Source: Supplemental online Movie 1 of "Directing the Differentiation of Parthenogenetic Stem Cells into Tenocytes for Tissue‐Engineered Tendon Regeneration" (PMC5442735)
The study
The authors compare parthenogenetic stem cells (pSCs, from eggs activated without fertilization) with J1 embryonic stem cells, derive mesenchymal stem cells from pSCs, and test mechanical stretch and a polymer scaffold for tendon engineering.

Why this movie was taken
It belongs to the comparison of what pSCs and J1 cells become in embryoid body culture. In the derivation protocol, 5-day embryoid bodies are plated on gelatin-coated dishes and grown in complete medium; cells spread out from them. The movie appears to be transmitted-light microscopy of one field of such a culture, with no visible fluorescent marker. No treatment is stated. Whether these are pSCs or J1 cells, and the day of culture, is not given. One panel; scale bar 100 µm; no clock or frame interval. The file has 225 frames, only about 5 of them distinct.

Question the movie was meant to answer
What do the cells in the embryoid body culture look like, and does any part of the field change or move over time?

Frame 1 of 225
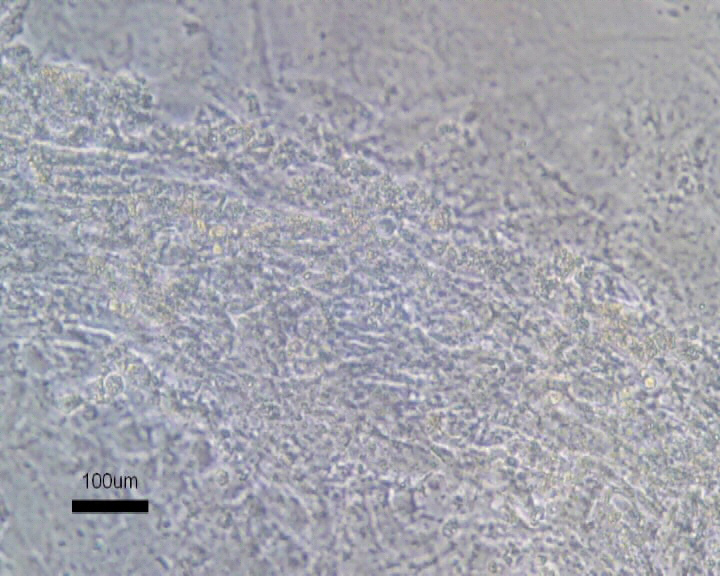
Cells from a plated embryoid body have built a thick, crowded band of tissue, roughly 400 µm across with diffuse edges, with thinner cell layers on both flanks. An embryoid body is an aggregate of pluripotent cells that, once released from self-renewal conditions, differentiates into derivatives of the three germ layers; on gelatin its outer cells attach, crawl out and keep specializing. The study asks whether parthenogenetic cells, which carry only maternal genomes and so lack normal paternal imprints, can do this as J1 embryonic stem cells do. Which of the two is filmed here is not stated.

Within the band, many cells or their borders run lengthwise as roughly parallel streaks, suggesting elongated cells aligned with one another, while granular clumps along the upper margin and scattered round, refractile bodies are probably piled-up, loosely attached or dying cells. Toward the flanks the cells flatten and contrast falls. The alignment would suit fibroblast-like mesenchyme, smooth muscle or cardiac muscle, but without a marker, shape alone cannot decide. In other embryoid body cultures, cardiomyocytes reveal themselves by spontaneous rhythmic contraction, so movement is the useful test. A single frame cannot show whether this tissue contracts, and with no frame interval any rate will remain unknown.

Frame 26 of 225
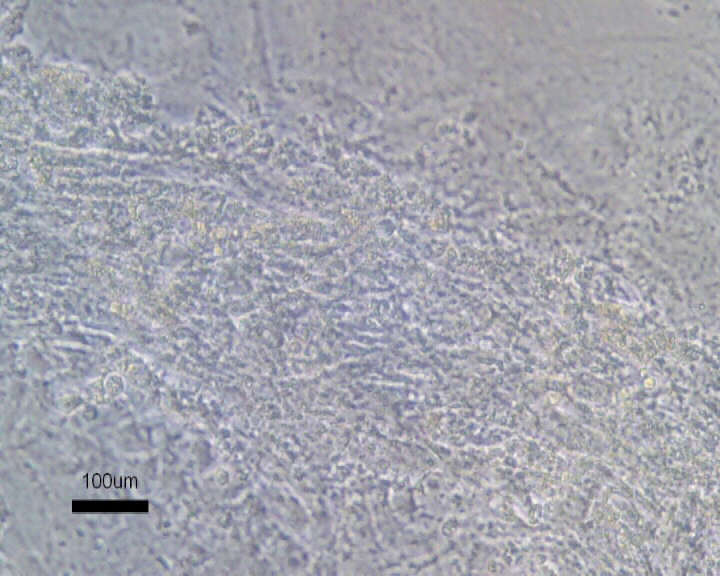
The thick band has contracted: tissue from both of its limbs has been drawn toward the middle, near a branched cell border. Cells along either limb move inward by up to about 3.5 µm, and tissue near the meeting point is squeezed locally by about 4% in area. The long streaks near the upper margin are carried inward by 1–2 µm, and the branched border shifts about 2 µm while its long arm moves along with it and turns fainter. Movement is still 1–2 µm where the band leaves the field, so the contracting tissue probably extends beyond it. The thin flanks and the large round cell at the lower margin move only a few tenths of a micrometre or less, as expected of cells anchored to the dish outside the pulling tissue.

Inward motion from opposite sides cannot come from the dish or stage drifting. A focus change is also a poor explanation, because the tissue stays as sharp as before. Actomyosin shortening in mechanically joined cells would produce this pattern, with some cells generating force and passive neighbours being dragged along; a beat of cardiomyocytes is one candidate. Slow, one-way compaction or rearrangement would look the same so far. To count as a beat, the band would have to return to its earlier shape.

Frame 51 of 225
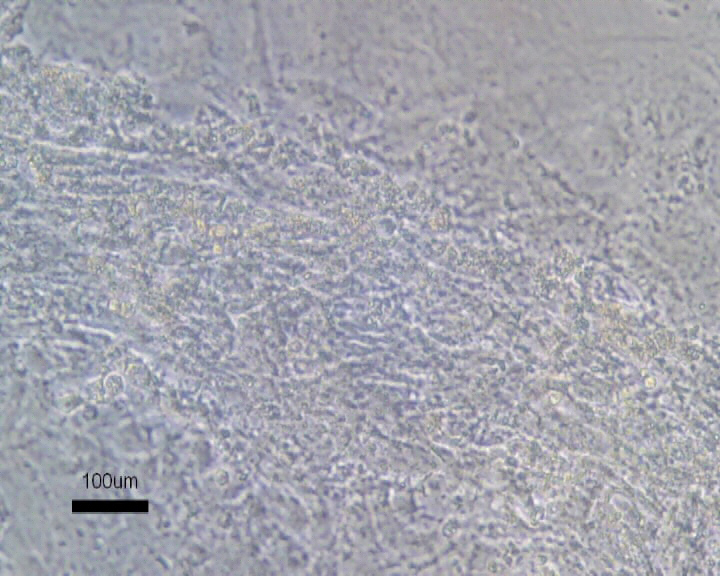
The band has relaxed, and its cells have returned to where they started. Tissue along both limbs moves outward along nearly the exact reverse of its inward path, and across the band the cells settle within a few tenths of a micrometre of their first positions. The branched border moves back about 2 µm and its long arm is bright again; the rounded cell or vesicle above it and a refractile body nearby return by about 2.5 µm. The large round cell at the lower margin and the thin flanks again stay put, so the tissue deforms between anchored surroundings.

A return this complete fits contraction and recoil, and rules out one-way migration, lasting rearrangement or compaction as the main cause. In known cardiomyocytes, calcium release drives actomyosin shortening; calcium removal then lets the cells and their stretched surroundings recoil. Cardiac cells are a likely source, since mouse embryoid bodies develop contracting cardiac areas within about 10 days of culture (PMC10339090), but that mechanism is inferred here. Smooth muscle could also shorten, and spontaneously contracting skeletal myotubes arise in some human pluripotent stem cell cultures (PMC4672046). One out-and-back movement shows a contraction but not a rhythm.

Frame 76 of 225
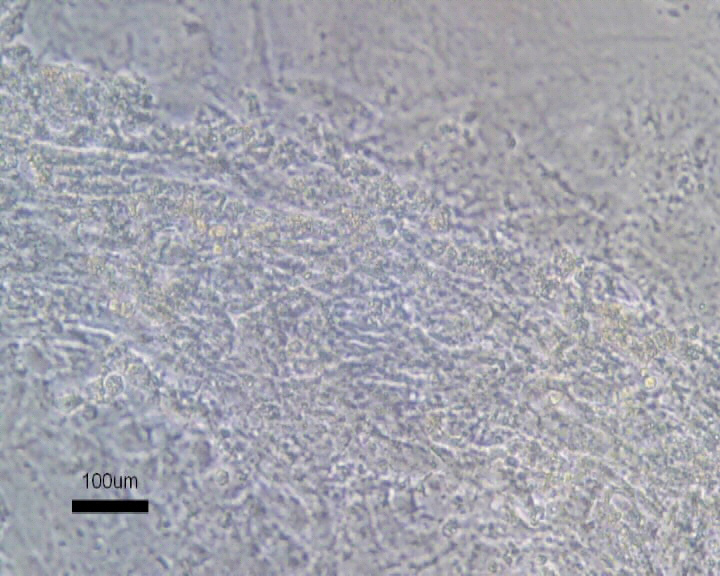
The band is at rest, with its cells holding the shape they regained by the last note. The branched border keeps its long arm and position, and it, the nearby refractile body, the rounded cell or vesicle, the parallel streaks and the large round cell at the lower margin all stay within about 0.1 µm of where they were. On the thin upper flank, a small refractile body has moved about 4 µm and changed its outline, continuing in the direction it has taken since the start while the cell layer beneath it stays still. It is probably loose material or a dying cell drifting just above the cells, and its movement says little about tension in the band.

Two matching states after the recoil, both equal to the first, point to a preferred resting shape, as expected when a contraction is followed by elastic return. They do not show rhythm, because a contraction could have occurred unseen between such sparse images. A second deformation of the same cells would be stronger evidence for repeated beating.

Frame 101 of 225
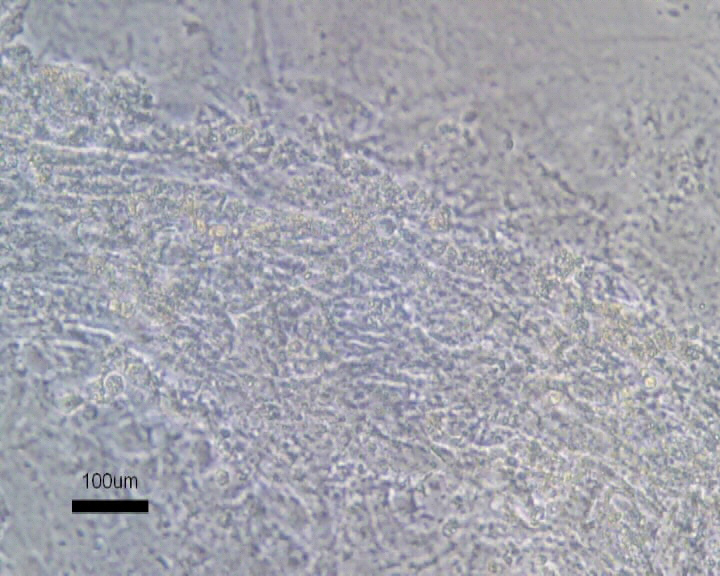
The cells of the thick band hold their resting shape for a third sampled moment since the recoil, with no second deformation. The branched border mid-band, the refractile bodies near it, the parallel streaks and the large round cell at the lower margin all match the previous note to within about 0.2 µm. On the thin upper flank, the small refractile body has again changed its outline and moved roughly 4 µm farther in the same direction, while the band is still. Its steady, one-way course suggests that it is drifting in the medium, though slow crawling cannot be excluded; a pull from the underlying cells is unlikely because they do not move with it.

The stillness suggests a connected tissue with a stable shape when unloaded, and argues against steady migration or rearrangement during this stretch. It neither confirms nor rules out repeated beating: cardiomyocytes in other embryoid bodies rest between contractions, and images this sparse could catch only those rests. The case for rhythm still depends on one out-and-back movement.

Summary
Cells from a plated embryoid body have formed a crowded band roughly 400 µm across, flanked by thinner layers. Many cells or cell borders inside it run roughly parallel, as in a connected tissue of elongated cells, though their identity is unmarked. Between frames 1 and 26 the band contracts: both limbs are drawn inward toward its middle by up to about 3.5 µm, squeezing the tissue there by about 4% in area, while the thin flanks and the large round cell at the lower margin hardly move. By frame 51 the tissue has gone back along the same paths to within a few tenths of a micrometre of its first shape, and it holds there at frames 76 and 101. Contraction followed by elastic recoil explains this: in known cardiomyocytes, calcium release shortens the myofibrils, and calcium removal lets the stretched tissue spring back. That molecular mechanism is inferred. Drift or a focus change does not explain it, because opposite sides converge, the flanks stay still and sharpness is constant. No interval is known, so these stages have frame numbers but no times or rates. From frame 126 the file repeats the same five images exactly, so the contraction seen again at frame 151 is the same one replayed.

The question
The movie answers most of it. It shows what the culture looks like: a thick, heterogeneous band with aligned streaks, granular clumps and refractile bodies, and flatter cells on its flanks (all frames). It also shows that much of the band moves, inward and back: compare frame 1 with frame 26, then frame 51. Frames 76 and 101 show a stable resting shape. This is good evidence for one contraction, and cardiomyocytes are the likeliest source, but one event among five distinct images, replayed in a loop, cannot establish rhythmic beating, a rate or the cell type. Nor can it compare pSCs with J1 cells: the filmed line is unstated, there is only one field, and beating alone would not tell them apart. Mouse parthenogenetic stem cells gave beating colonies by day 10 of a hanging-drop and plating protocol (PMC4482509), and mouse embryonic stem cell embryoid bodies also contract within about 10 days (PMC10339090).

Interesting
First, the contraction draws in both limbs of the band, yet fades out toward the anchored flanks. Displacement is still 1–2 µm where the band leaves the field, so the connected tissue probably extends beyond it. I am confident that the movement is convergent and reversible; which cells generate the force and which are dragged along is unknown. Continuous video with displacement mapping and calcium imaging, then blebbistatin to block myosin and troponin T staining, would test this.

Second, a small refractile body on the upper flank moves in one direction throughout, about 18 µm from frame 1 to frame 101, in steps of roughly 4–6 µm. It keeps moving while the band rests and the cells beneath it stay still. It could be floating debris or a crawling cell; I lean toward debris. Tracking with a membrane dye and a viability stain would separate them.

Third, refractile globules cluster within the band but are sparse on its flanks. They could be lipid-filled cells or dying cells in crowded, poorly supplied tissue. This is a guess from appearance; a neutral-lipid dye and cleaved caspase-3 staining would distinguish the two.

